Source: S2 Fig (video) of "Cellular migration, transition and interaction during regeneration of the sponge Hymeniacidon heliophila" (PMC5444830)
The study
The authors let internal tissue of a living sponge attach to glass coverslips placed inside a cut explant, then remove the coverslips to seawater. This removal starts regeneration (time 0). They film the first hours to describe how the different cell types behave.

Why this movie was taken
It is one of several fields chosen to have different cell densities and proportions of cell types. This one has a low density of cells with mesenchymal phenotype (varied shapes, from spherical to fusiform), which lie over a flat basal epithelial layer, the basopinacoderm. Silica spicules are also present in these cultures. Single panel, grayscale transmitted light; no stain or fluorescent marker is indicated for this movie. No treatment or added cells are mentioned; natural seawater, 18–20 °C. The methods give one image every 10 min; the printed clock runs from 00:00 to 01:00, which with 7 frames fits hours:minutes. Scale bar 100 µm.

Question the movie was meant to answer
What do the sparse cells with mesenchymal phenotype do at the start of regeneration, and does their distribution in the field change over time?

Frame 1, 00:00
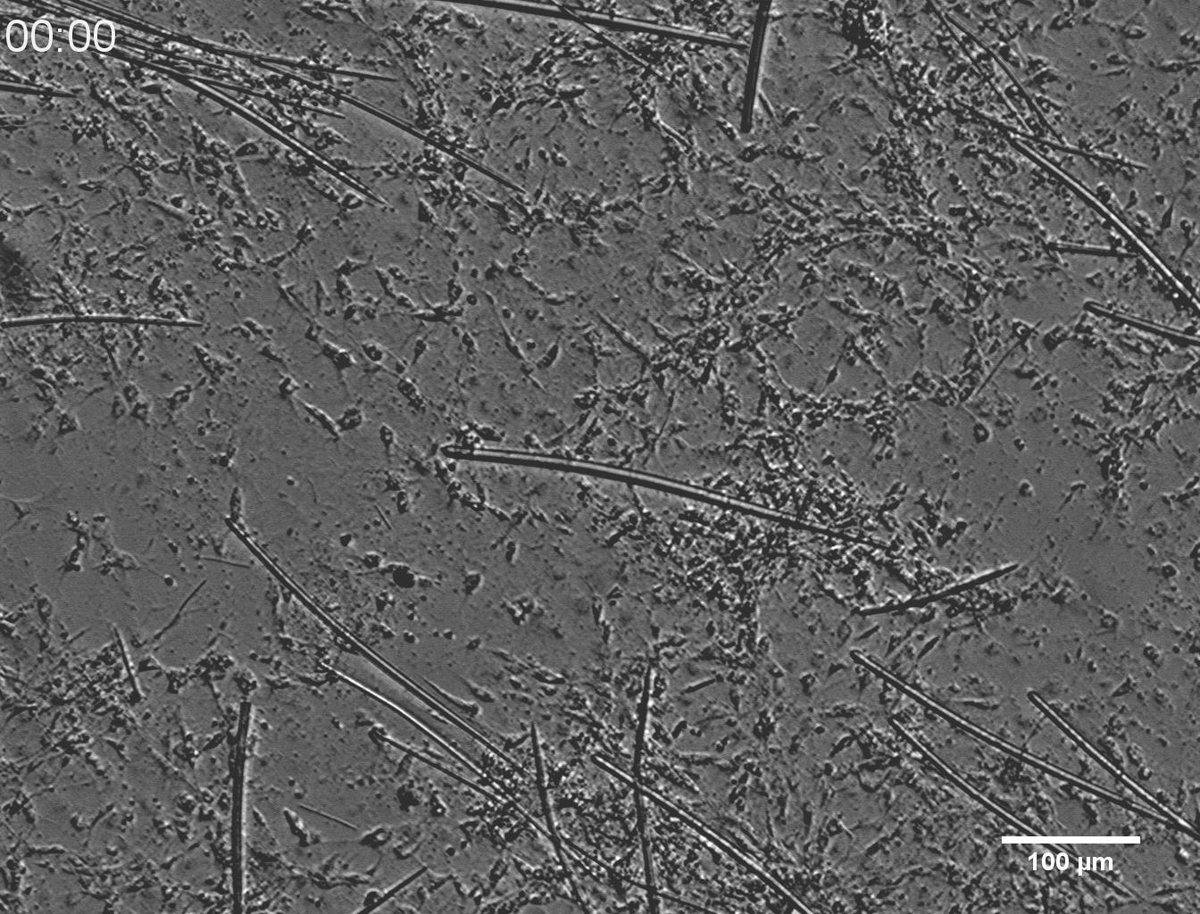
This is a thin remnant of living sponge at the moment its covering tissue was pulled away. Its floor is the basopinacoderm, a sheet of very flat cells that normally anchors the sponge to its substrate; here it is probably the smooth, nearly featureless ground between cells, too thin to show clear borders without a stain. On it lie cells with mesenchymal phenotype, some rounded and others fusiform with tapered ends, suggesting that many are adhering and perhaps crawling. Silica spicules, the rods of the skeleton, lie among them. In intact sponges, motile mesohyl cells such as archaeocytes move through the matrix, and archaeocytes can differentiate into other types; transmitted light alone cannot assign these cells to a type.

Removal from the explant leaves the cells without their surrounding tissue, and the movie asks whether these sparse cells stay put, disperse or gather as regeneration begins.

At time 0 the cells are already unevenly spread: single cells and short chains separated by bare floor, with denser patches of small rounded cells, notably around the central spicule. These patches could be torn-off tissue remnants or cells held by the spicules, so they are a baseline and not yet evidence of aggregation.

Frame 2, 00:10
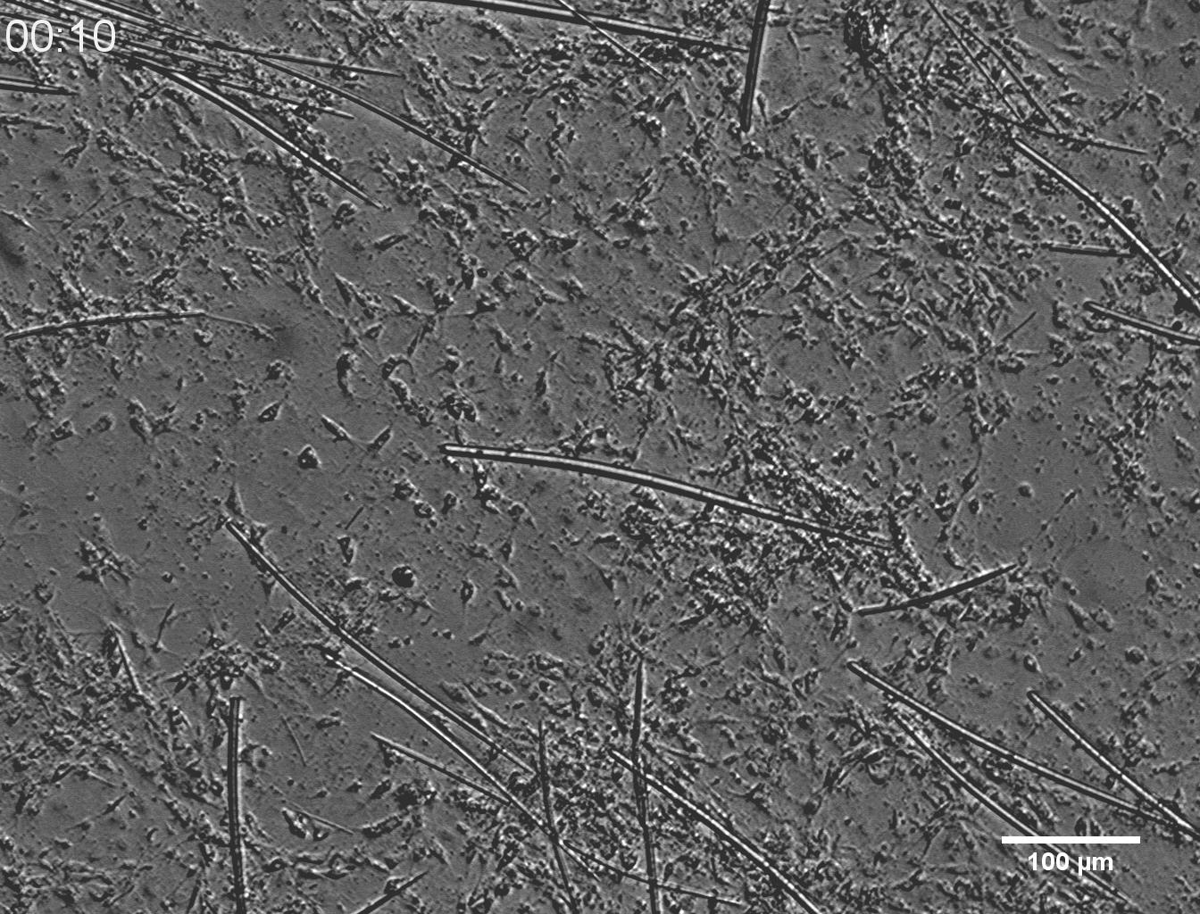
The cells with mesenchymal phenotype are already crawling. Within ten minutes, most of the single cells and short chains between the spicules have taken up new positions, so I can't match many of them one to one. Several spicules and a dark rounded body in the sparse region hardly moved, which argues against drift of the whole field and favours active migration, probably actin-driven, over the basopinacoderm. In another field of this study, tracked cells advanced about 10 µm in their first ten minutes; steps of that size would be enough to scramble neighbours here.

The dense patch at the central spicule persists but has been remodelled: its lower part is now lobed, and the loose strand that already linked it to the neighbouring short spicule has tightened. To its right, elongated cells joined by thin processes now line up across formerly sparse floor. Cells are probably exchanging contacts, but one interval shows no clear net gathering or dispersal.

A few spicules tilted or shifted, perhaps pulled by attached cells. The largest shift measured among those near the patch is in the long oblique spicule that crosses the uprights below it: its upper end moved about 14 µm.

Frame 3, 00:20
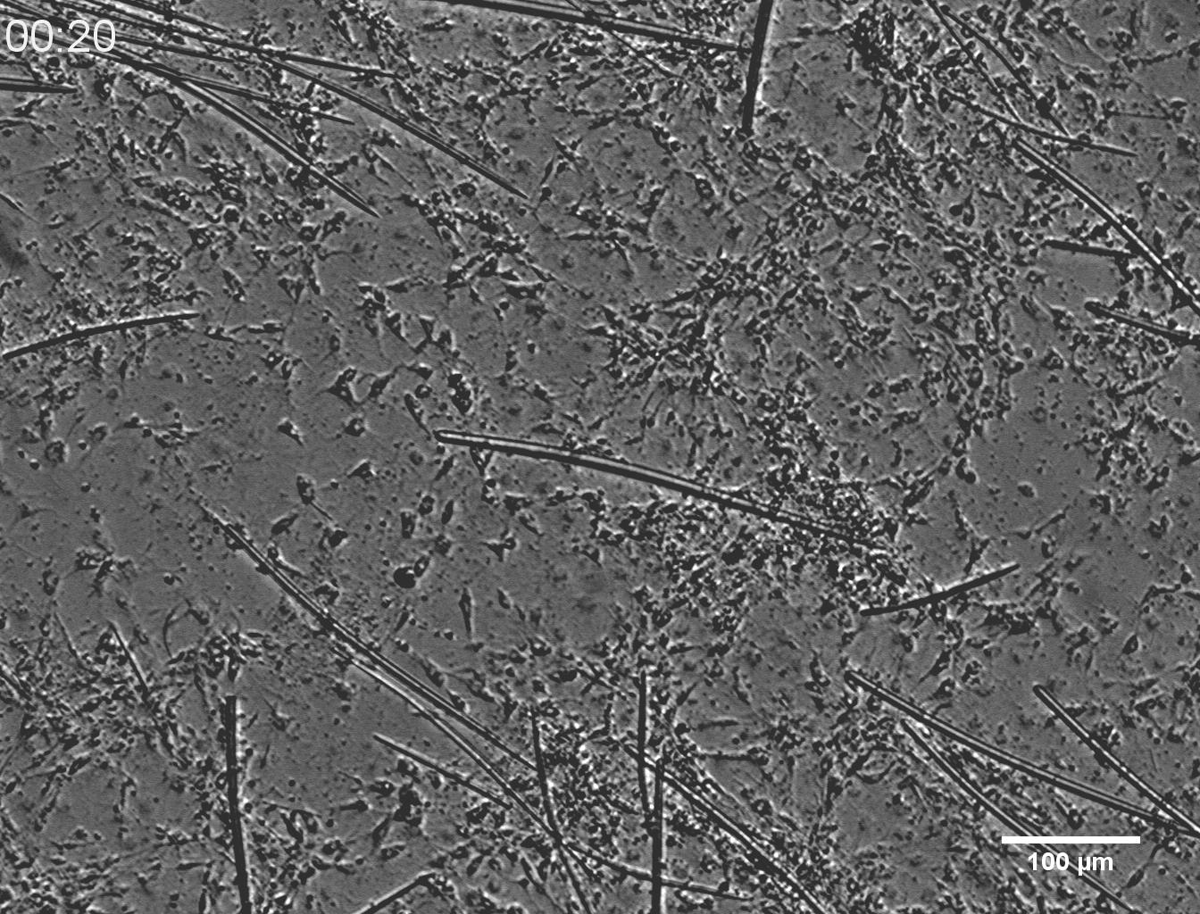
The cells with mesenchymal phenotype keep crawling and swapping neighbours, without yet gathering into distinct aggregates. In the sparse region, spindle-shaped and angular cells with fine processes have again changed position, while the dark rounded body stays put, so local migration still explains this better than drift. The line of elongated cells to the right of the central spicule has loosened: its upper part is still a crowded strand beside bare floor, but below that it is now separate cells and a small cluster. Some contacts therefore seem brief, although the path itself stays occupied.

The patch around the central spicule persists but looks looser: small gaps show between its cells, and the strand to the short spicule is less compact. Cells may be spreading or leaving, though a focus shift also sharpens their outlines, so I wouldn't call this dispersal yet.

The central spicule's free end has moved about 10 µm, two nearly aligned upright spicules below it are now offset, and the long oblique spicule crossing them has shifted sideways again by a similar distance. Because other spicules barely moved, attached cells are probably pulling locally, although slight settling is possible.

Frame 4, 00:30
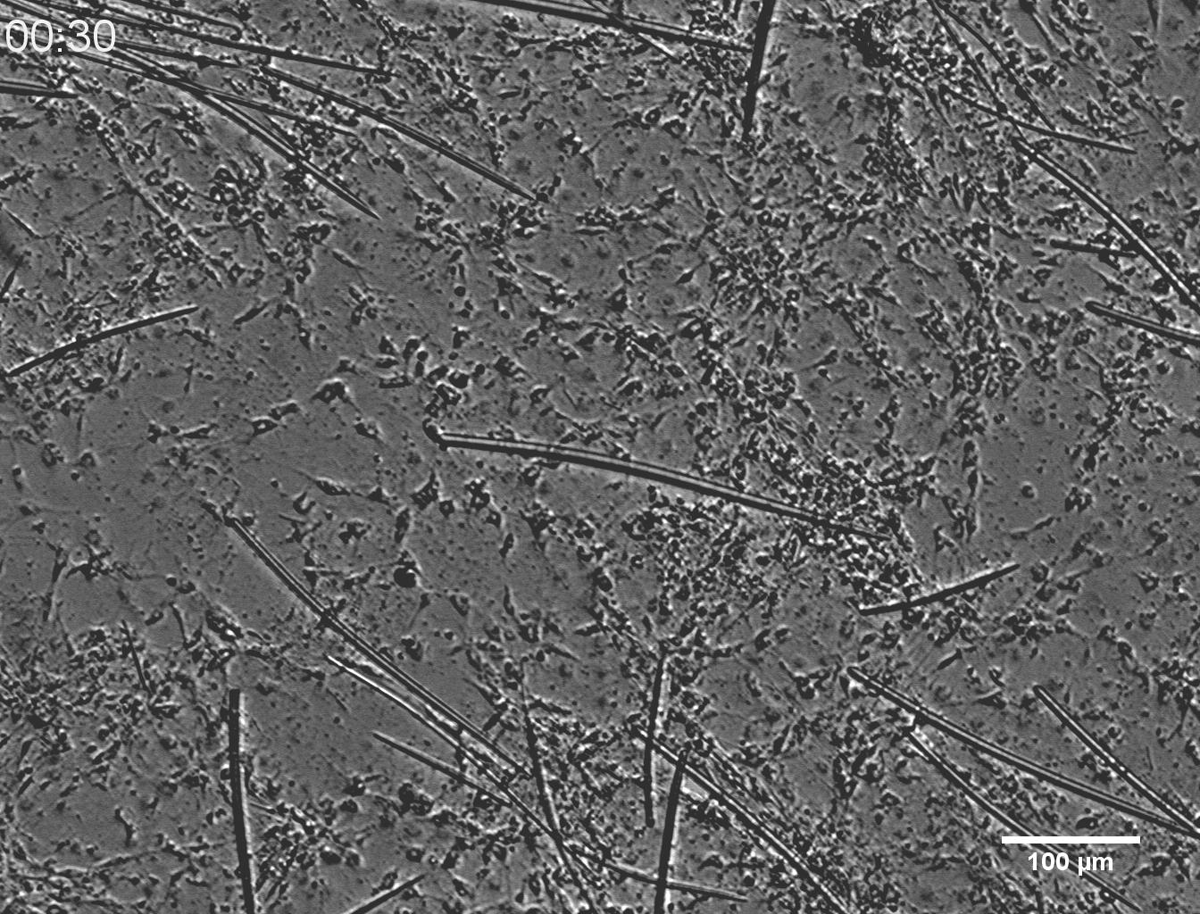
The cells with mesenchymal phenotype keep crawling, and their movement now reshapes groups as well as single cells. Below the central spicule, the dense patch has opened into two lobes, one under the shaft and one between its tip and the short spicule. Both remain crowded, so the looseness at 00:20 was probably rearrangement rather than the start of dispersal. From the lower lobe, a loose trail of cells now leads toward the top of the upright spicule, where more cells have gathered. Above the shaft, cells form a more continuous band toward the next dense patch.

The two upright spicules have tilted in the same direction, their upper ends shifting by roughly 15 µm, and the long oblique spicule that crosses them has moved a similar distance sideways, while the short spicule and the dark rounded body hardly moved. Traction from attached cells would explain this local motion, and spicules that touch may also carry one another; settling remains possible.

In the sparse region, cells again change places and form small groups and short chains beside bare basopinacoderm. To the right of the central spicule, elongated cells once more lie end to end along the edge of bare floor. This hints at local gathering, but ten-minute steps can't show whether those contacts last.

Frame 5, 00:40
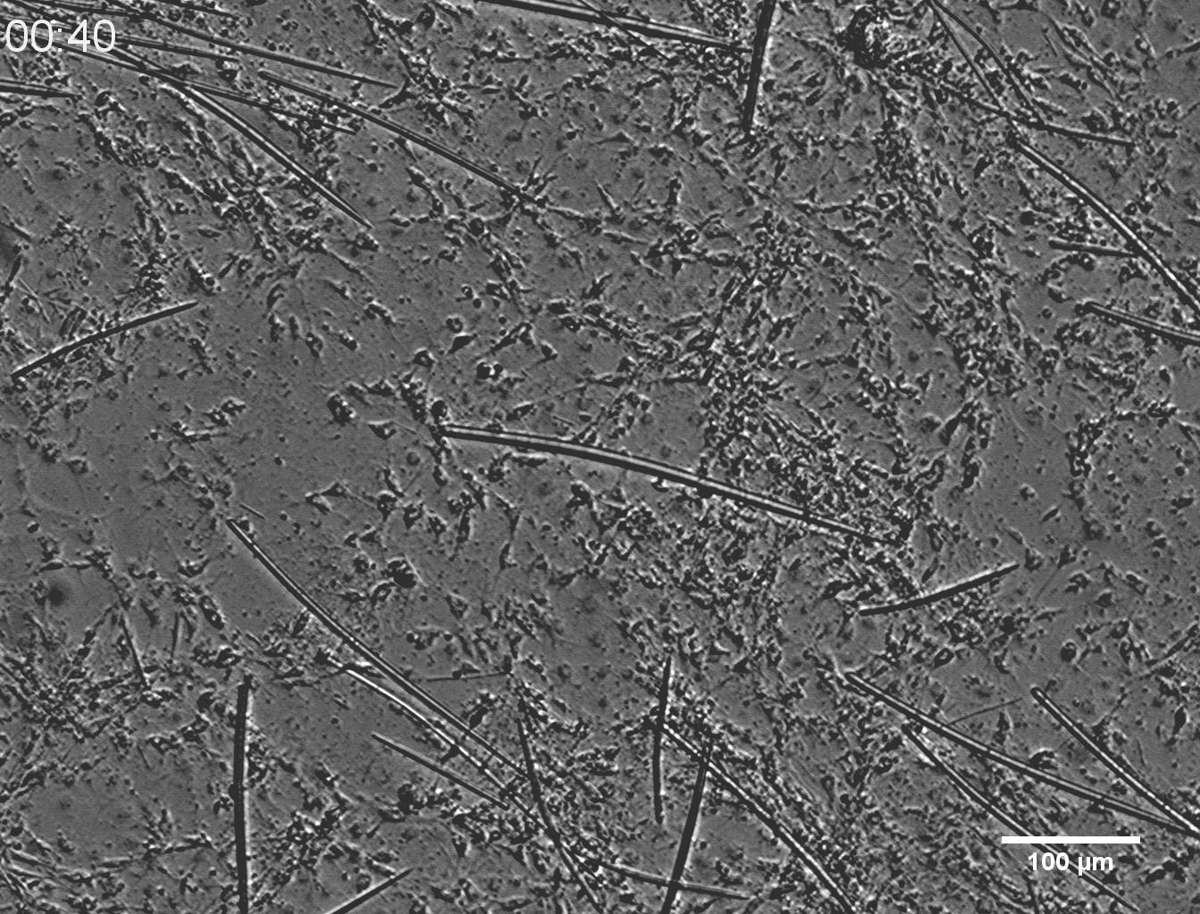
The cells with mesenchymal phenotype are now leaving the dense patch at the central spicule and spreading into looser streams, so local dispersal is clearer than at 00:20. The lobe between the spicule's tip and the short spicule has thinned, exposing basopinacoderm. The lobe under the shaft has loosened and extended into a broad band toward the upright spicules, replacing the narrow trail. Above the shaft, many cells look elongated and lie in roughly parallel oblique rows, as expected if neighbours crawl along shared paths, perhaps guided by contact with each other or by matrix.

Elsewhere, cells form more continuous cords, notably in the upper right, while floor to the left of the central spicule stays sparse. Gathering and dispersal therefore seem to run together, but across the field spreading is ahead: cells cover the floor more evenly than at the start.

The long oblique spicule has made its largest step so far, its upper end moving about 20 µm sideways, with cells crowded around that end. The lower upright spicule, which it crosses, has tilted further by nearly the same amount, while the short spicule barely moved. Continued motion in the same direction favours local cell traction over a single settling event, without proving it, and the upright may partly be carried by the spicule it touches.

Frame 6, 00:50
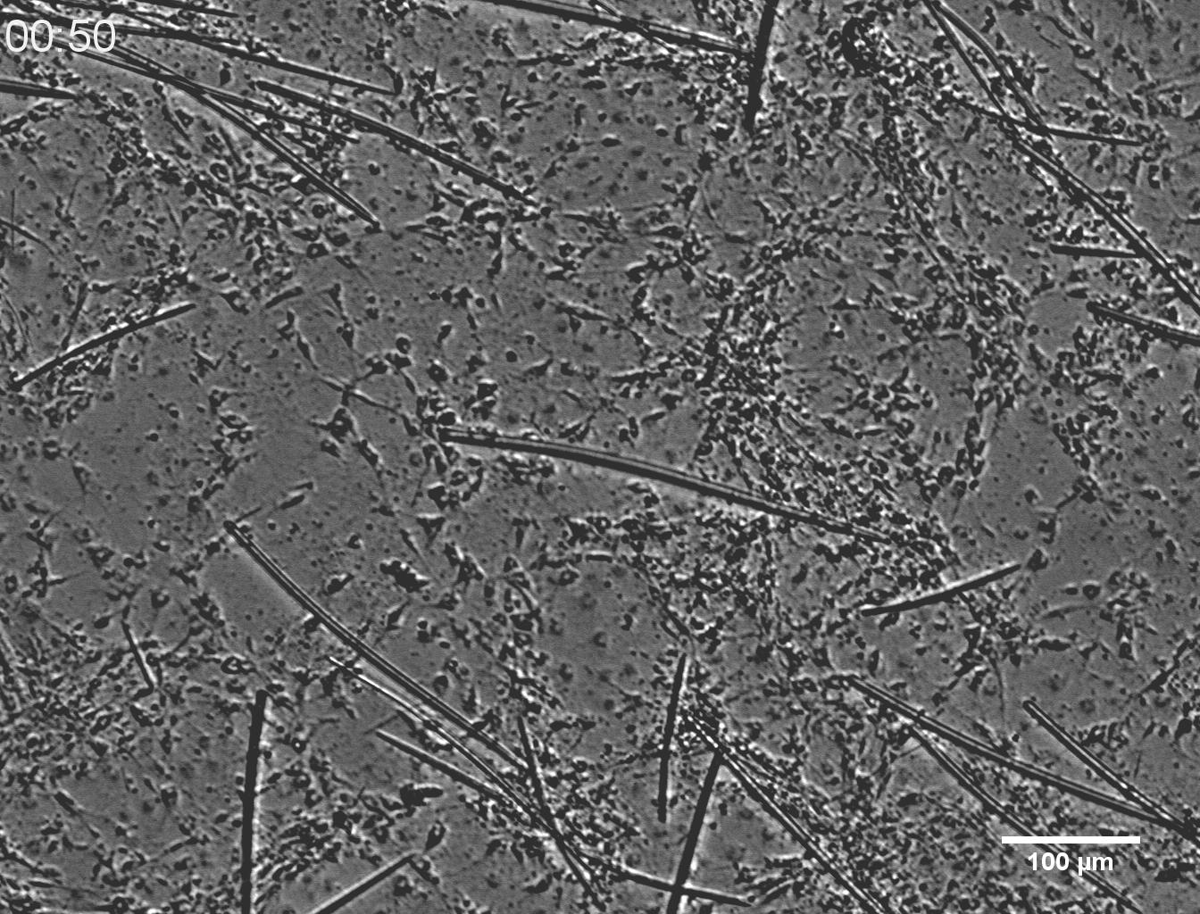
The cells with mesenchymal phenotype are now gathering into narrower strands that border patches of open basopinacoderm. The broad band below the central spicule has loosened, and a curved file of elongated cells runs along the edge of a bare patch to the top of the upright spicule. Neighbours are probably crawling along one another or along tension-bearing matrix; neither is resolved here.

Around the spicule's tip, cells again bridge toward the short spicule, so the thinning at 00:40 was not the start of steady dispersal. The oblique rows above the shaft persist, although individual cells within them can't be matched, so this path outlasts one interval. The upper-right cord also remains.

The long oblique spicule has moved sideways by almost 20 µm again, with a dense group of cells around its upper end and floor left open behind it. Both upright spicules keep tilting the same way, by about 10 µm at their upper ends, as if pulled by the same cells or carried along. Another far to their left now tilts similarly, but one near the scale bar shifts the opposite way, which favours local cell traction over field drift.

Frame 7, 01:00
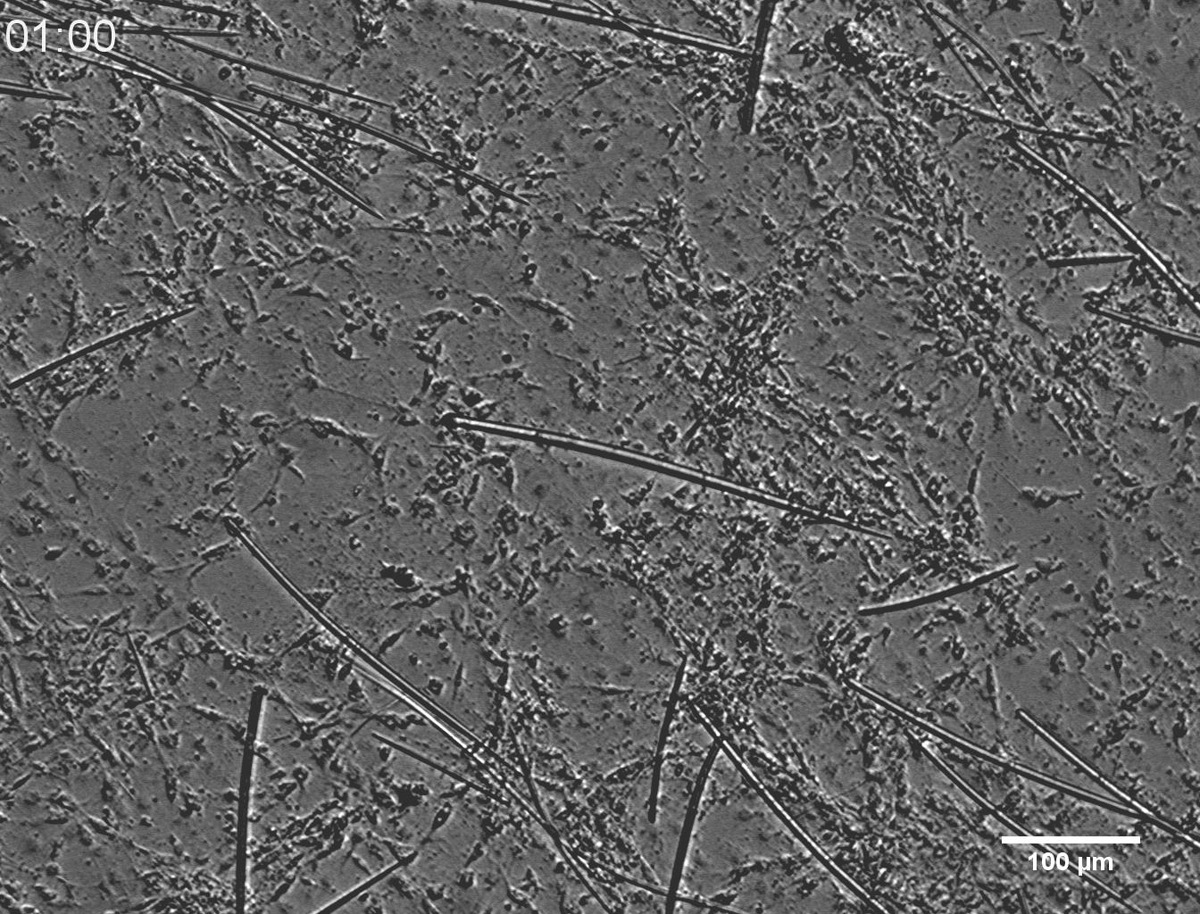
The cells with mesenchymal phenotype are consolidating into broader cords and local clusters, still without one dominant aggregate. The file along the bare patch below the central spicule has persisted and now joins a denser cluster at the tops of the upright spicules, around the upper end of the travelling oblique spicule. Another group has gathered around the end of a second oblique spicule farther right. The upper-right cord has widened into an oblique band of roughly parallel, elongated cells. Adhesion between neighbours and shared crawling paths would explain this, though a focus change sharpens the outlines and may exaggerate the alignment.

The upright spicules' upper ends have nearly stopped moving; the lower end of the shorter one shifted instead, by about 7 µm. The long oblique spicule still advances, but only by about 10 µm, which brings its upper end to roughly 80 µm from where it began, mostly sideways. Local forces have probably changed, though settling remains possible.

Over the hour, sparse cells migrated and their pattern was rebuilt: new cords and clusters formed locally, yet coverage of the floor as a whole ended somewhat more even than it began. Early dispersal therefore outweighs gathering at the scale of the field. Whether these cords later become regenerated tissue is not shown.

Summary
A thin sponge remnant begins reorganising when its covering tissue is removed. Cells with mesenchymal phenotype crawl over the basopinacoderm, which probably serves as their floor, among silica spicules. At 00:00 they lie as single cells, short chains and denser patches, notably at the central spicule. By 00:10–00:20 most single cells have moved and neighbours have changed, while several spicules and a dark rounded body stay almost still, so active crawling explains this better than drift. At 00:30–00:40 the patch at the central spicule opens into lobes and then looser streams, and cells cover the floor more evenly. By 00:50 cells line up along the edges of bare floor, and by 01:00 they form broader cords and local clusters, including a band of roughly parallel cells at upper right. Meanwhile one long oblique spicule is carried about 80 µm and its neighbours tilt, probably under cell traction. Adhesion and shared crawling paths could build the cords, but neither molecules nor matrix are visible. Gathering and local dispersal run together, and no single aggregate dominates.

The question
Partly answered. The sparse cells do not stay put: they crawl, change neighbours and redistribute. Their distribution changes in two ways. Across the field, coverage becomes modestly more even, by roughly 10% at scales of a few cells, mostly by 00:40. Locally, the dense patch opens and cords and clusters form, while the floor left of the central spicule stays sparse throughout. So this first hour shows redistribution with some spreading, not net aggregation. That fits work on the same species, which describes outward spreading over floor with only the basal epithelium in the first hours and collective migration into clusters within a day [PMC13582140]; in another field of this study, sparse cells gather visibly only over several hours. Coverage is only a stand-in for cell counts. Ten-minute steps prevent tracking of most cells, focus changes may exaggerate alignment, and one field without a stain cannot identify cell types or show whether the cords become tissue.

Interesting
1. Spicules move selectively. The long oblique spicule crossing the uprights travels about 80 µm at its upper end, mostly sideways and fastest at 00:30–00:50, with cells crowded around that end late in the hour; the left-margin spicule swings, its outer end moving roughly 40 µm and its inner end just over 10 µm. The short spicule near the centre barely moves. Cells may reposition skeleton very early. Confidence: motion high, cell traction moderate. Test: faster filming with and without an actomyosin inhibitor, plus beads or loose spicules on cell-free floor.

2. Bare floor persists left of the central spicule and beyond the short spicule at right. Both areas are sparse from 00:00, so neither was cleared during the movie; a few cells enter them, and strands run along the right-hand one. The floor may differ in adhesion or matrix, or cell-to-cell attraction may keep it empty. Confidence: pattern moderate, cause low. Test: label matrix and basopinacocyte borders, then map cell tracks onto them.

3. The dark rounded body in the sparse region hardly moves while neighbours crawl; from 00:50 it looks lobed, perhaps with cells attached. It could be a non-motile cell, a small aggregate or debris. Confidence: immobility high, identity low. Test: viability and nuclear stains, then electron microscopy.

